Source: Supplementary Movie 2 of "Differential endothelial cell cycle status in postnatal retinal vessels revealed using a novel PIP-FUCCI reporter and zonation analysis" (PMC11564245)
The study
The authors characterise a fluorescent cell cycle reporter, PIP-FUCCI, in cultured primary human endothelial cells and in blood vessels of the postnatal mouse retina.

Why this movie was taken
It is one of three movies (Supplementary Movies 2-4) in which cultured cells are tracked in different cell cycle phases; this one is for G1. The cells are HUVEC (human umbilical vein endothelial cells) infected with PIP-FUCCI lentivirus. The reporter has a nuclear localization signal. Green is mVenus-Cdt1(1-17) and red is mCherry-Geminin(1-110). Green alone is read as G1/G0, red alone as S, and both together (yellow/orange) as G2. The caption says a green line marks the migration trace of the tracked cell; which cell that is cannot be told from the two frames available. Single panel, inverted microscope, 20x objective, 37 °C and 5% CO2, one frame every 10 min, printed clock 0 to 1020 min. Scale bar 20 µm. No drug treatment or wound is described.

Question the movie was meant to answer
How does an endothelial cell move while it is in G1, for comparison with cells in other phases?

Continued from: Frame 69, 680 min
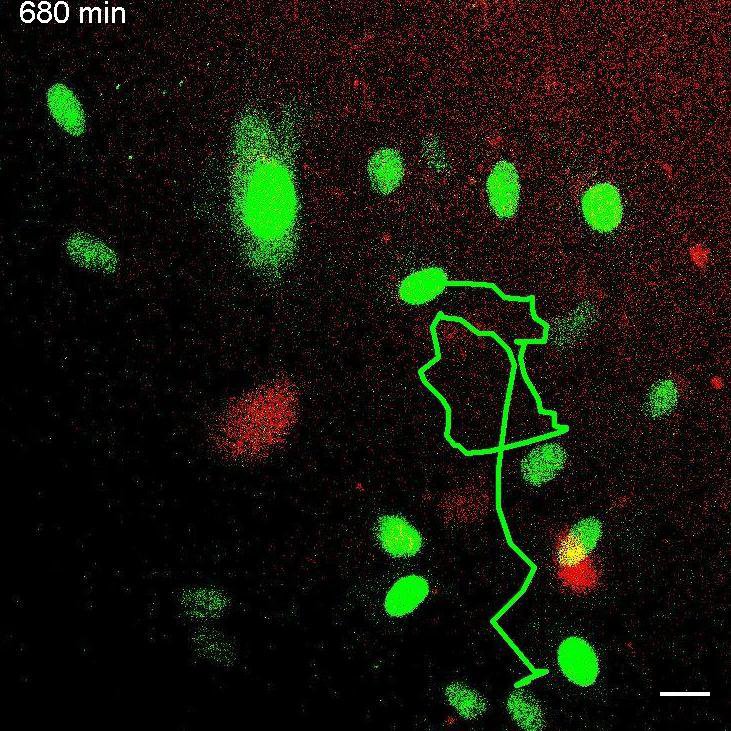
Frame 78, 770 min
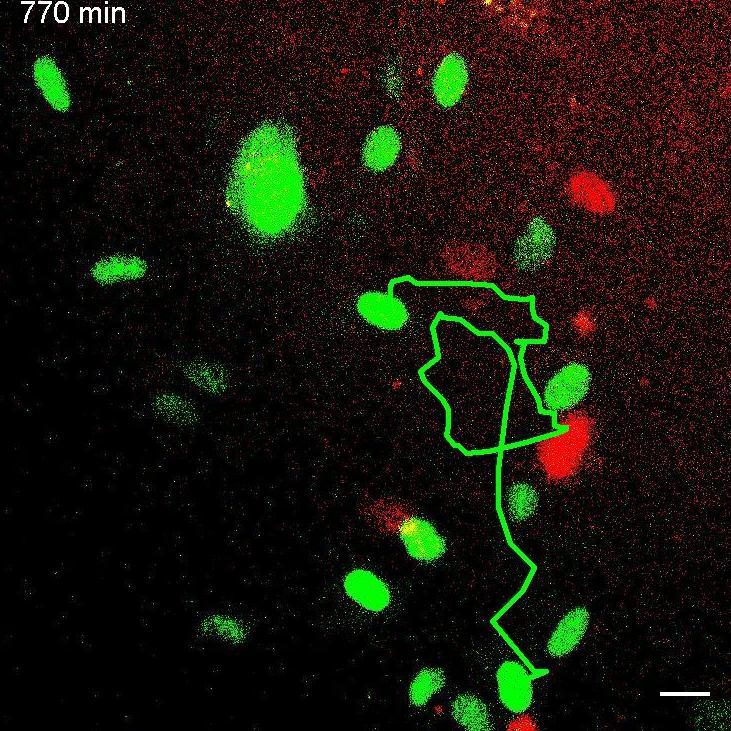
One G1 endothelial cell crosses into S phase, the clearest such transition so far. Its Cdt1 is strong at 700 min and nearly gone by 710, leaving a faint Geminin nucleus in the same place that brightens through 770. Abrupt loss fits PCNA-coupled CRL4-Cdt2 degradation once replication starts. Geminin is already creeping up at 690–700 min, under strong Cdt1, so APC/C-Cdh1 was probably switched off slightly before replication began; its slow rise reflects synthesis.

The mitotic cell loses its remaining Geminin by 700, and two faint Cdt1 nuclei emerge there, clear by 740 and about 19 µm apart at 770. They are probably its daughters rebuilding Cdt1 in early G1.

The tracked cell stays in G1 but slows to roughly 2–4 µm per 10 min, about 19 µm net in 90 min. It turns about 90° while its nucleus rotates, so repolarisation now comes without a sprint.

The brightest Geminin cell moves almost 50 µm, crossing successive G1 nuclei and emerging Geminin-only, which confirms that the mixed signal was overlap, not G2.

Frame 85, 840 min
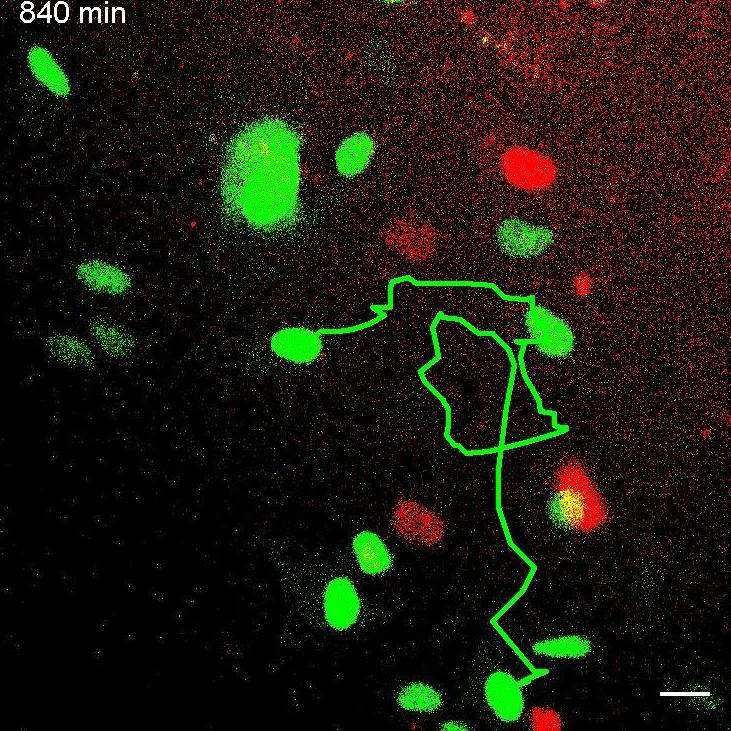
The tracked cell turns its slow repolarisation into another G1 run, so the previous lull was not lasting arrest. Its nucleus creeps about 2 and 4 µm, steps about 11 µm by 800 min, then eases to roughly 4–6 µm per 10 min, about 37 µm net. It now points along its path, as expected if a stable front is pulling, and stays Cdt1-only.

The two probable young daughters travel over 40 µm the same way while staying about 18 µm apart. Early G1 cells can therefore move as a pair, perhaps through a retained junction.

One dim Cdt1 nucleus probably enters S phase: it dims only slightly until 810 min, halves by 820 and is undetectable by 830. Loss within 20 min matches the under-30-min Cdt1 destruction reported for this reporter in other primary human cells (PMC11219882). No Geminin follows yet, so defocus remains an alternative. The dim Geminin nucleus beside the G1 pair brightens, consistent with S-phase accumulation.

Both new double-signal spots are overlapping nuclei, not G2: one pair separates into single-reporter nuclei by 840 min, and the other overlaps only partly. No mitosis appears.

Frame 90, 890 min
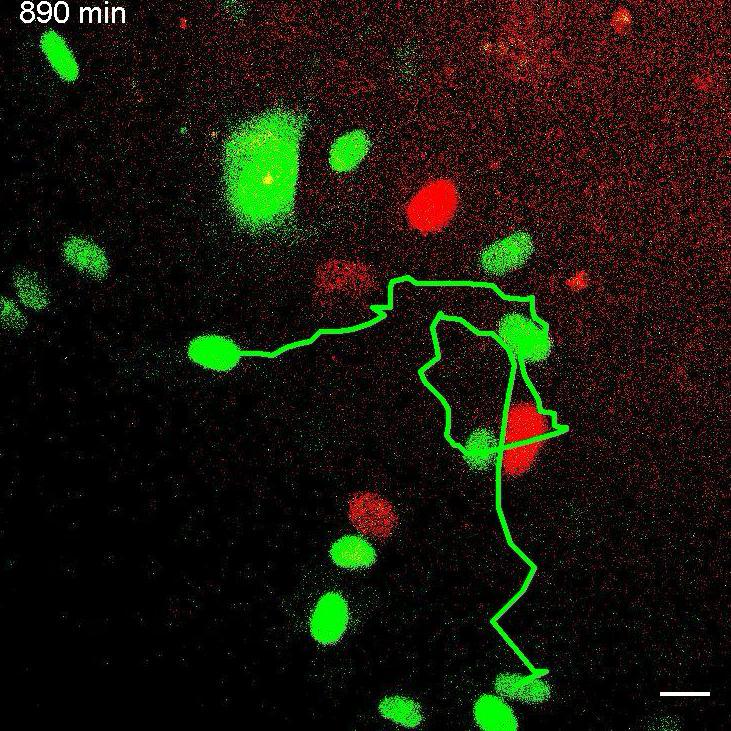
The tracked endothelial cell is now in one of its more persistent G1 runs, gathering speed instead of braking. Its nucleus steps from about 4 to 8–9 µm per 10 min, covering roughly 34 µm almost straight with its long axis along the path, while Cdt1 stays strong without Geminin. Faint mVenus ahead of the nucleus at 890 min may outline its leading cytoplasm.

Many neighbours advance the same way. The bright Geminin cell travels about 41 µm, the dimmer Geminin cell nearby about 31 µm, and the probable sisters still move as a pair, reaching the field edge. The very bright G1 cell again barely moves, so this is migration rather than stage drift; local streaming or junctional pulling is plausible.

The overlapping Cdt1 and Geminin nuclei separate by 850 min, confirming two cells. They then travel together for roughly 42 and 33 µm, the Geminin nucleus rotating and changing shape, which could mean adhesion or contact guidance between them. No mitosis or clear phase switch appears.

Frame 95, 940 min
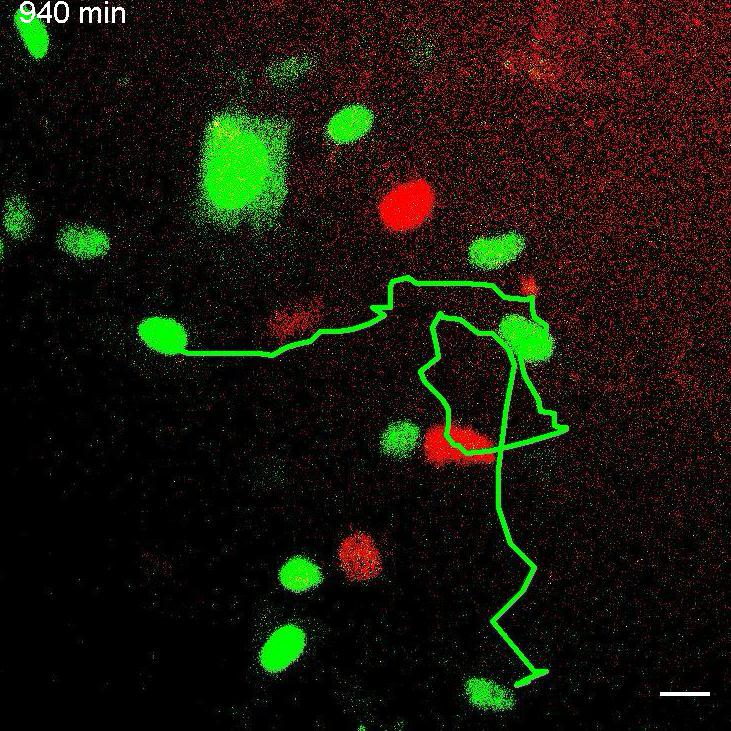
The tracked G1 cell ends its persistent run by braking. Its nucleus steps about 5 and 8 µm, then 6, 3 and 2 µm per 10 min, roughly 22 µm net, and tilts off its path as it slows. It stays Cdt1-only. Earlier rotations like this preceded turns, so it is probably repolarising.

The Geminin cell and dim G1 cell I described as travelling together overlap again from 900 to 930 min, then separate, having moved about 26 and 32 µm. The mixed signal is again overlap, not G2. The Geminin nucleus repeatedly swings and elongates, suggesting strong cytoskeletal forces; adhesion or crawling over its neighbour could supply them.

Two other G1 cells move about 22 µm in parallel, keeping near 30 µm spacing, while a dimmer Geminin cell takes another heading. Its sparse Cdt1 specks could mark approaching G2 but are too weak to call. The usually static, very bright G1 cell shifts its nucleus about 10 µm, leaving extranuclear mVenus on the opposite side. No mitosis or clear phase switch appears.

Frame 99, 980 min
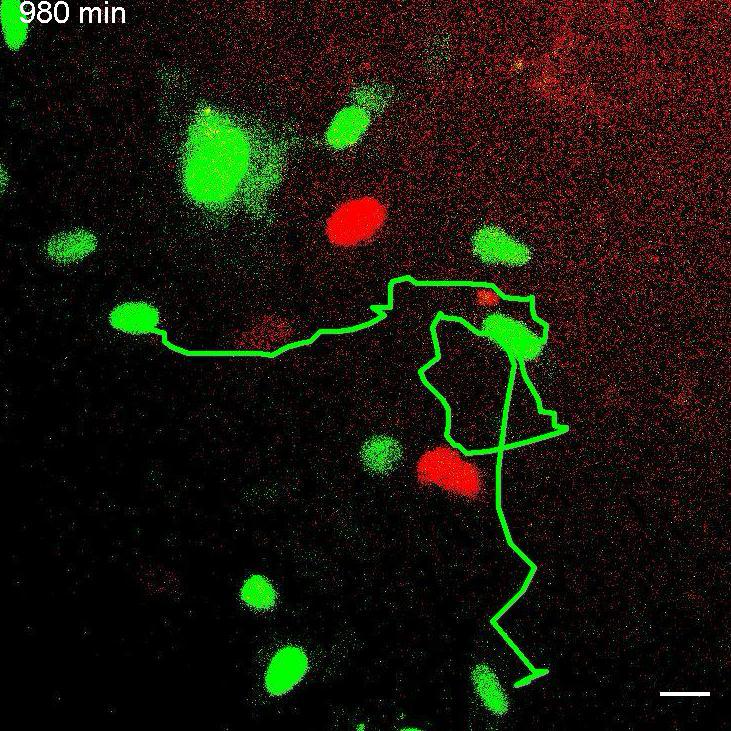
The dimmer Geminin cell beside the two lower G1 cells enters mitosis. Its compact nucleus dissolves into a wide haze by 950 min, as expected when the nuclear envelope breaks down. The haze is still visible at 960, faint at 970 and gone by 980, consistent with APC/C-driven destruction at mitotic exit, although rounding out of focus may contribute. No daughters are identifiable yet. The sparse Cdt1 I called too weak for G2 therefore probably did mark late G2.

The tracked cell stays in G1 and bends onto a new heading, supporting repolarisation. Its nucleus swings to lie broadly along the path, but its steps fall from about 6 to 1 µm, roughly 13 µm net, so no sprint follows.

A dim G1 cell covers about 34 µm and draws up against a bright G1 neighbour, whose nucleus rotates; contact is plausible but unseen. The brightest Geminin cell travels about 21 µm without gaining Cdt1. The other bright Geminin nucleus kinks and reorients beside its G1 neighbour without dispersing, favouring mechanical deformation over mitosis.

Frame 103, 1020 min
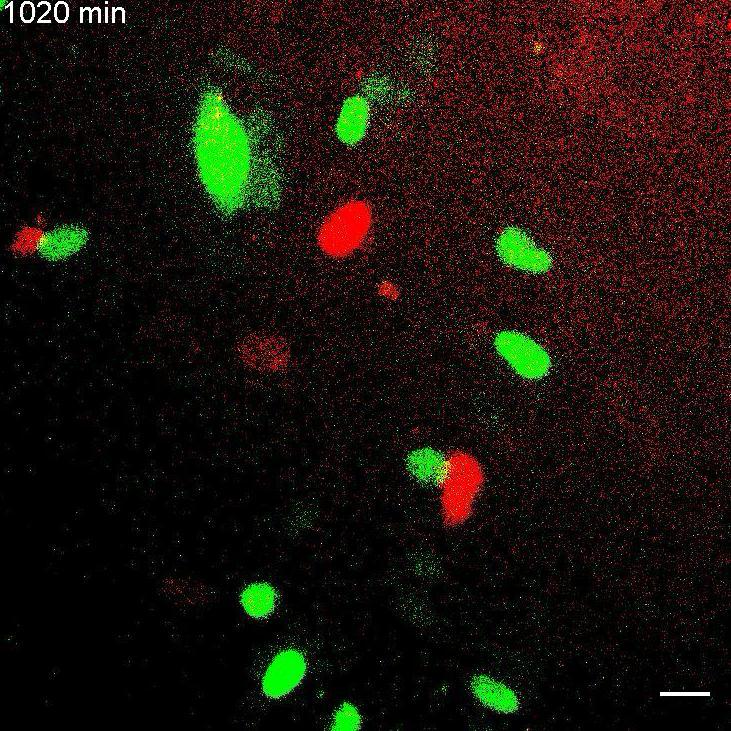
The tracked cell appears to leave G1 and enter S phase, ending the period it was followed for. Its Cdt1 nucleus is strong at 980 min, barely visible in almost the same place at 990, and gone by 1000. Such fast loss without travel fits PCNA-coupled CRL4-Cdt2 destruction at replication onset. Geminin is not yet clear there, as expected if it accumulates more slowly, so the call rests on Cdt1 alone. If the cell was born at about 0–10 min, it spent some 16 h in cycling G1, not lasting G0. Its final slowing may be coincidental, since it paused often before.

Beyond the lower G1 pair, a faint Geminin-only nucleus becomes clearer, consistent with early S phase. It could be the cell that lost its dim Cdt1 at about 830 min, but it was not visible in between.

A Geminin cell enters from the edge and meets a dim G1 cell, while another pivots as a G1 neighbour moves about 18 µm to it. Mixed signal is confined to the contacts, so this is overlap, not G2. The very bright G1 nucleus lengthens and narrows, probably under cytoskeletal tension. Faint Cdt1 patches cannot yet be assigned as daughters.

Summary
These HUVEC nuclei show their cell cycle state through two opposing degradation systems. Cdt1(1-17) is destroyed once replication begins and returns in G2; Geminin(1-110) accumulates from about S-phase onset and is removed after mitosis (mechanism known from other work). The cells cycled asynchronously while moving. Geminin dispersed into a haze and vanished in several probable mitoses (one already under way at 0 min, then about 20–40, 70–90, 150–170, 190–210, 230–260, 450–480, 670–700 and 950–980 min), and faint Cdt1 nuclei emerged near some of them. One G1 cell lost Cdt1 between 700 and 710 min just as Geminin began to rise, the clearest G1-to-S transition; two dimmer nuclei lost Cdt1 as fast (540–550 and 820–830 min).

The tracked cell was probably born at 0–10 min and was followed from 40 min. It ran, reversed, paused and turned repeatedly, then lost Cdt1 between 980 and 1000 min, probably entering S phase after about 16 h. Its nucleus often rotated and slowed before taking a new heading, probably as its unlabelled front repolarised.

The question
In G1, the tracked cell alternates runs with pauses, turns and reversals instead of holding one direction. Its trace reaches roughly 500 µm by 840 min for only about 160 µm net displacement, averaging about 6 µm per 10 min. Steps ranged from almost nothing to about 24 µm (160–170 min), with a second sprint of about 14 µm per step (370–390 min), without a visible phase change. The frames at 400, 560 and 840 min show the looping trace best, and 840–890 min gives a persistent run. Other G1/G0 cells ranged from nearly static to fast. The single cells in the companion movies were slower, about 3.6 µm per 10 min in S and 3.4 in G2. The movie answers clearly for one cell, but only partly for G1 as a phase; one cell per phase cannot establish a difference.

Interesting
First, weak Cdt1 can mark G2. Two Geminin cells slowly regained a little Cdt1 over one to two hours before mitosis (450 and 670 min), whereas the cell that entered mitosis at 230 min showed none in over three hours. Geminin-only cells are therefore not always in S. Low mVenus expression or late Cdt1 recovery could explain this. I am fairly confident; PCNA imaging or EdU pulses with DNA content, alongside reporter levels, would test it.

Second, one very bright Cdt1 cell with extranuclear mVenus wandered within only about 35 µm from 310 min, without dividing, while neighbours moved. It could be quiescent, senescent or burdened by overexpression. The low motility is clear, the cause uncertain; Ki-67, p21, senescence staining and a graded lentiviral dose would help.

Third, neighbours shared headings around 600–650 and 840–890 min, and probable sisters moved as a pair in early G1. Junctional coupling is plausible, but confidence is low because junctions are invisible and some cells moved oppositely. VE-cadherin imaging, perturbing junctions and comparing velocity correlation with spacing would test it.

